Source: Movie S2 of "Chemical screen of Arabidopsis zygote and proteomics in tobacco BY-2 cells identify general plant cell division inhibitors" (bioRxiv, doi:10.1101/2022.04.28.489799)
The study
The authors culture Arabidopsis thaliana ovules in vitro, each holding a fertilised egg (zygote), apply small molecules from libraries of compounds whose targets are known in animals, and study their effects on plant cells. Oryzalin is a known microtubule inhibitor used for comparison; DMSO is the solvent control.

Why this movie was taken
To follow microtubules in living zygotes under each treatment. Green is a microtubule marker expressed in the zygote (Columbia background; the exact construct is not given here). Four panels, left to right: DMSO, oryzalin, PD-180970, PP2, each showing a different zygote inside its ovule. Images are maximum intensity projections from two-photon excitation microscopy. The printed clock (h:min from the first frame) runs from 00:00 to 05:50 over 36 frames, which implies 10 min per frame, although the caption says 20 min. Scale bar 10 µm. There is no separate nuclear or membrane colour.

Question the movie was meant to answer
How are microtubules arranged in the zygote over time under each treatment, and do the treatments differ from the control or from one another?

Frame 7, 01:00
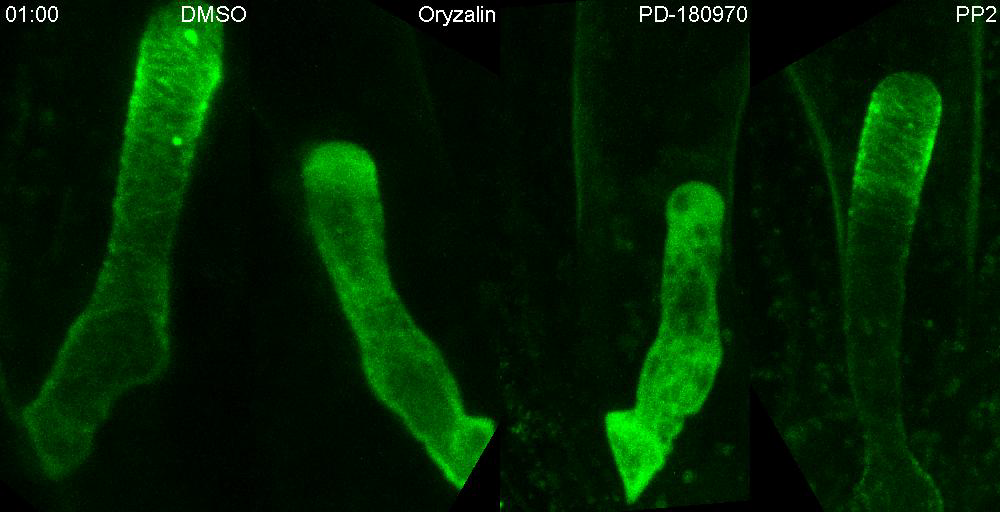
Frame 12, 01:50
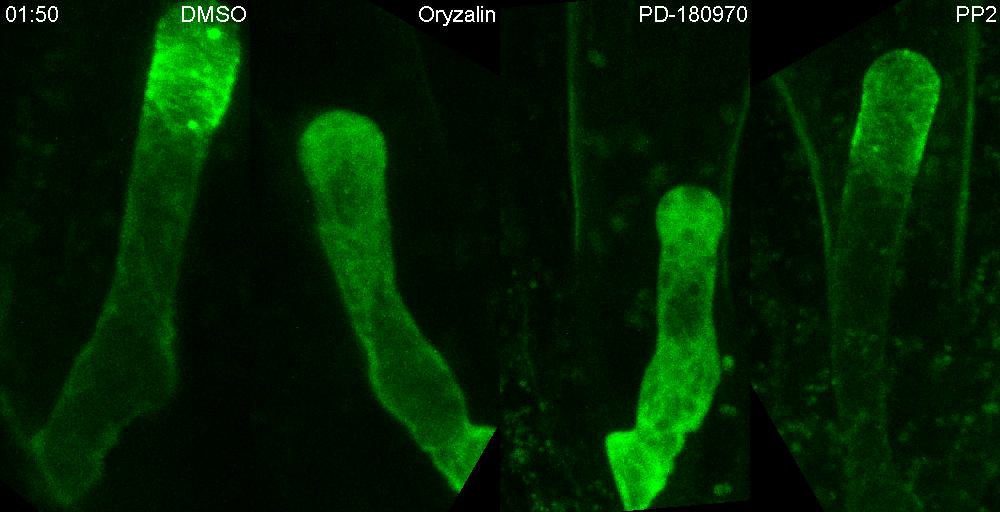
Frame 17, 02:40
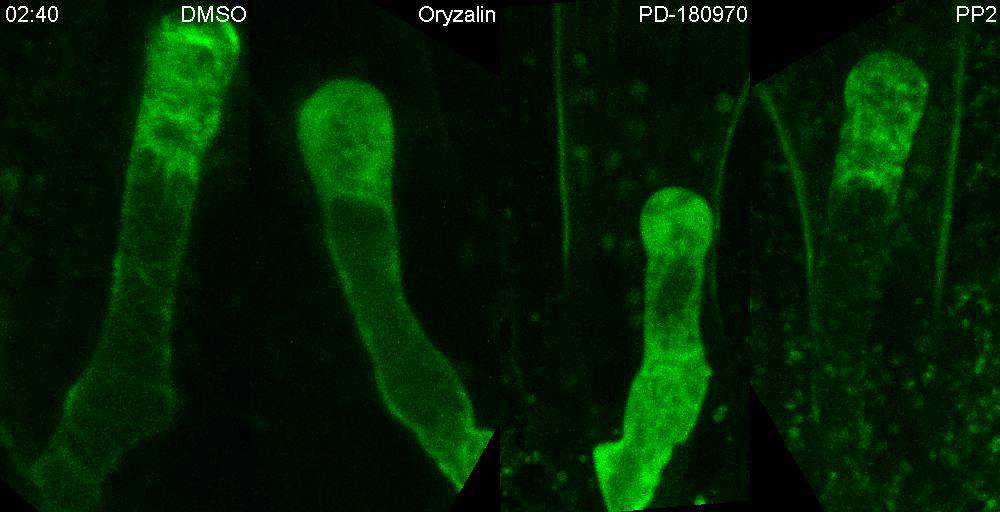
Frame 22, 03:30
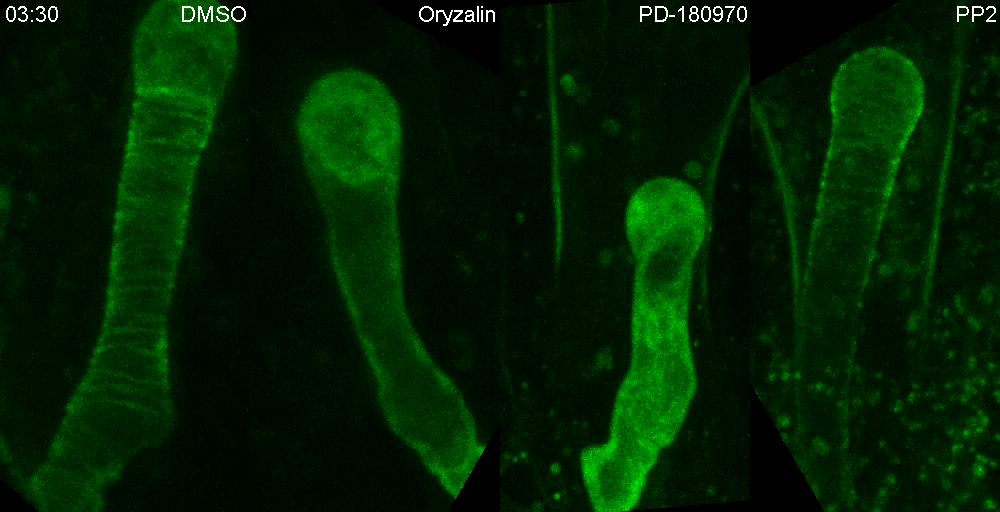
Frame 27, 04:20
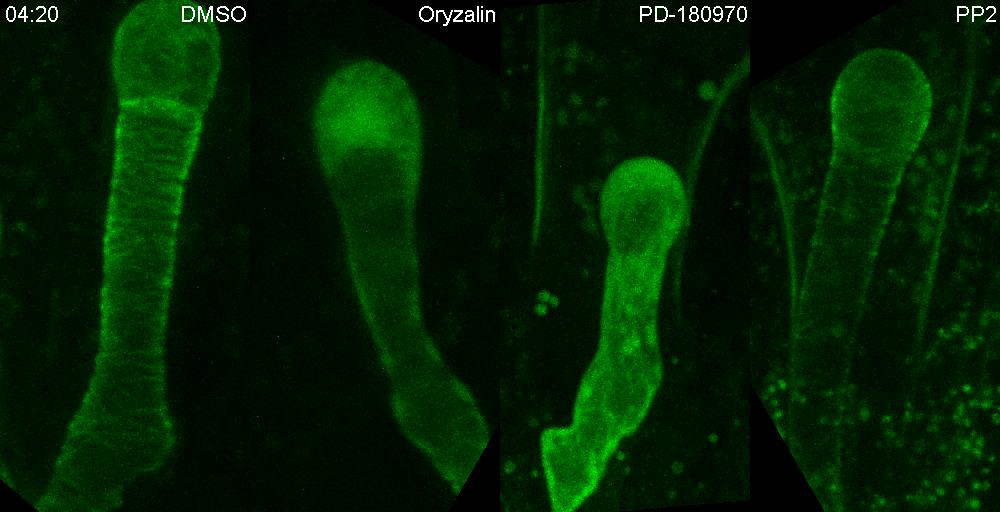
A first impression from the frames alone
The PP2 mitotic figure is waisted, with little signal between its halves, and no crosswise array follows. Seen: at 02:30 the marker forms two bright masses along the axis with a narrower, dimmer middle. At 02:40 a patchy subapical array has replaced it, with no crosswise structure. The DMSO cell at 02:30 has the reverse pattern, with the brightest signal across the middle. Known: plant phragmoplasts assemble from midzone microtubules between separating chromosomes. Inference: PP2 may deplete or fail to stabilise midzone (interzonal) microtubules, so the defect would begin in anaphase rather than at phragmoplast expansion. Alternatively, this is an ordinary early anaphase and a brief phragmoplast fell between frames.

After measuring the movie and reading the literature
Waisted spindle under PP2 is probably ordinary anaphase
The one waisted figure in the one PP2-treated plant zygote cannot be told from normal anaphase, although in two PP2-treated tobacco cells the middle of the dividing spindle later held fewer microtubules than in two untreated cells.

The test this claim needs, a DMSO zygote at the same point of anaphase, does not exist in the movie. The DMSO cell goes from an unwaisted spindle in frame 15 to a phragmoplast bar in frame 16, and the figure shows these frames are 20 minutes apart, twice what the movie clock says. The zygote claim therefore rests on one frame of one PP2 cell.

In that frame the waist is real. Signal across the middle is 0.73 of that in the lobes, and the bright zone narrows from 38 to 22 pixels. But the middle is not empty: it averages 223 of 255, while the lobes are clipped. Untreated tobacco BY-2 cells reach 0.69 in normal anaphase, and a DMSO tobacco cell in Movie S3 also shows a waist one frame before its phragmoplast. The patchy array that follows is in the DMSO zygote too. What PP2 lacks is the lasting transverse line and, in a different zygote, the cell plate. The paper reports that loss and prints this very frame as a spindle.

Tobacco cells filmed every 30 seconds give a partial test of the reader's idea, with two PP2 and two untreated cells. All begin near 0.93. At 3 to 4.5 minutes after anaphase onset the PP2 cells average 0.46 and 0.72, the controls 0.73 and 0.87, so only one of two PP2 cells falls outside the controls. At 5 to 7 minutes both do (0.50 and 0.62 against 0.75 and 0.87), but by then controls are building the phragmoplast that PP2 is already known to prevent. In the strong cell the middle drops to about 0.4 of its own metaphase level while its halves and total signal hold, at matched elongation, so bleaching is not the cause. It thins by 2.5 to 3 minutes; control Kinesin-12 gathers clearly at 4.5 to 5, though one control has a faint noisy earlier excess. Moss shows no dip (0.95 against 0.92). PP2 tobacco spindles were longer from the start, and the second was oblique.

The authors say the central gap is present under PP2 and mark it earlier than in the control, without measuring it. The journal version, PMC9971157, says the same. What remains new is one strong and one ambiguous tobacco cell suggesting an earlier midzone deficit. Mechanism is untested. Verdict: the zygote waist is most likely ordinary anaphase, followed by the phragmoplast loss already in print.

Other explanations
1. Ordinary anaphase caught between 20 min frames, no zygote midzone defect: about 60-65% for the zygote frame. For: control BY-2 gaps down to 0.69, DMSO waist in S3. Against: nothing decisive in the zygote.
2. Authors' model: PP2 acts from phragmoplast initiation through loss of class II Kinesin-12, and the gap is normal or secondary: about 45%. For: no midzone PAKRP1 in S4 PP2, S5 PP2 overlaps a control until about 4.5 min, moss shows no dip. Against: S4 PP2 thins at 2.5-3 min, before clear midzone kinesin in controls at 4.5-5 min; but S5 control has a noisy excess from 1-4 min (4-7 units), so early motor cannot be excluded.
3. Brief zygote phragmoplast missed: about 7%. DMSO's bar is in one frame only, so S2 cannot exclude it; no lasting line in PP2, and no cell plate in S1.
4. Focus, tilt, saturation or cell differences inflating the gap: about 20%. PP2 BY-2 spindles were longer before anaphase (132-133 v 102-111 px) and S5 PP2 is oblique.

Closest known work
Nearest: PMC9971157 (opened in passages), the journal version. Same: PP2, zygote and BY-2, phragmoplast loss, gap present, Kinesin-12 absent; it adds that phospho-mimic PAKRP1 does not rescue. Left as new: only the measured depth and early timing of the BY-2 gap. 
PMC6747500 (opened in passages): review; Kin12A/B double mutants fail to organise phragmoplasts, MAP65-3 marks the anaphase overlap before PAKRP1/1L arrive, ple-2 has wider midzones. Genetic, not PP2. 
PMC13323771 (opened in passages): likens PP2 to tio mutants and suggests TIO as target; no anaphase midzone deficit in passages read. 
PMC11074315 (search abstract only, not opened): alpha-Aurora and MAP65-3 at the midzone.

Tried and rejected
Zygote pair as a midzone test: stages do not match and lobes are clipped. Patchy frame-17 array as a PP2 effect: also in DMSO. Printed 10 min clock: refuted by Fig. 1. Moss S6 as a repeat: 0.95 PP2 v 0.92 DMSO at 3-4.5 min; no dip, instead a small spindle that shortens. Global fading or bleaching for S4 PP2: total signal stays at 1.0-1.24 of metaphase. S3 for measuring the waist: spindles too few pixels, used only by eye. Spindle axis from outline failed on round spindles; fibre direction used.

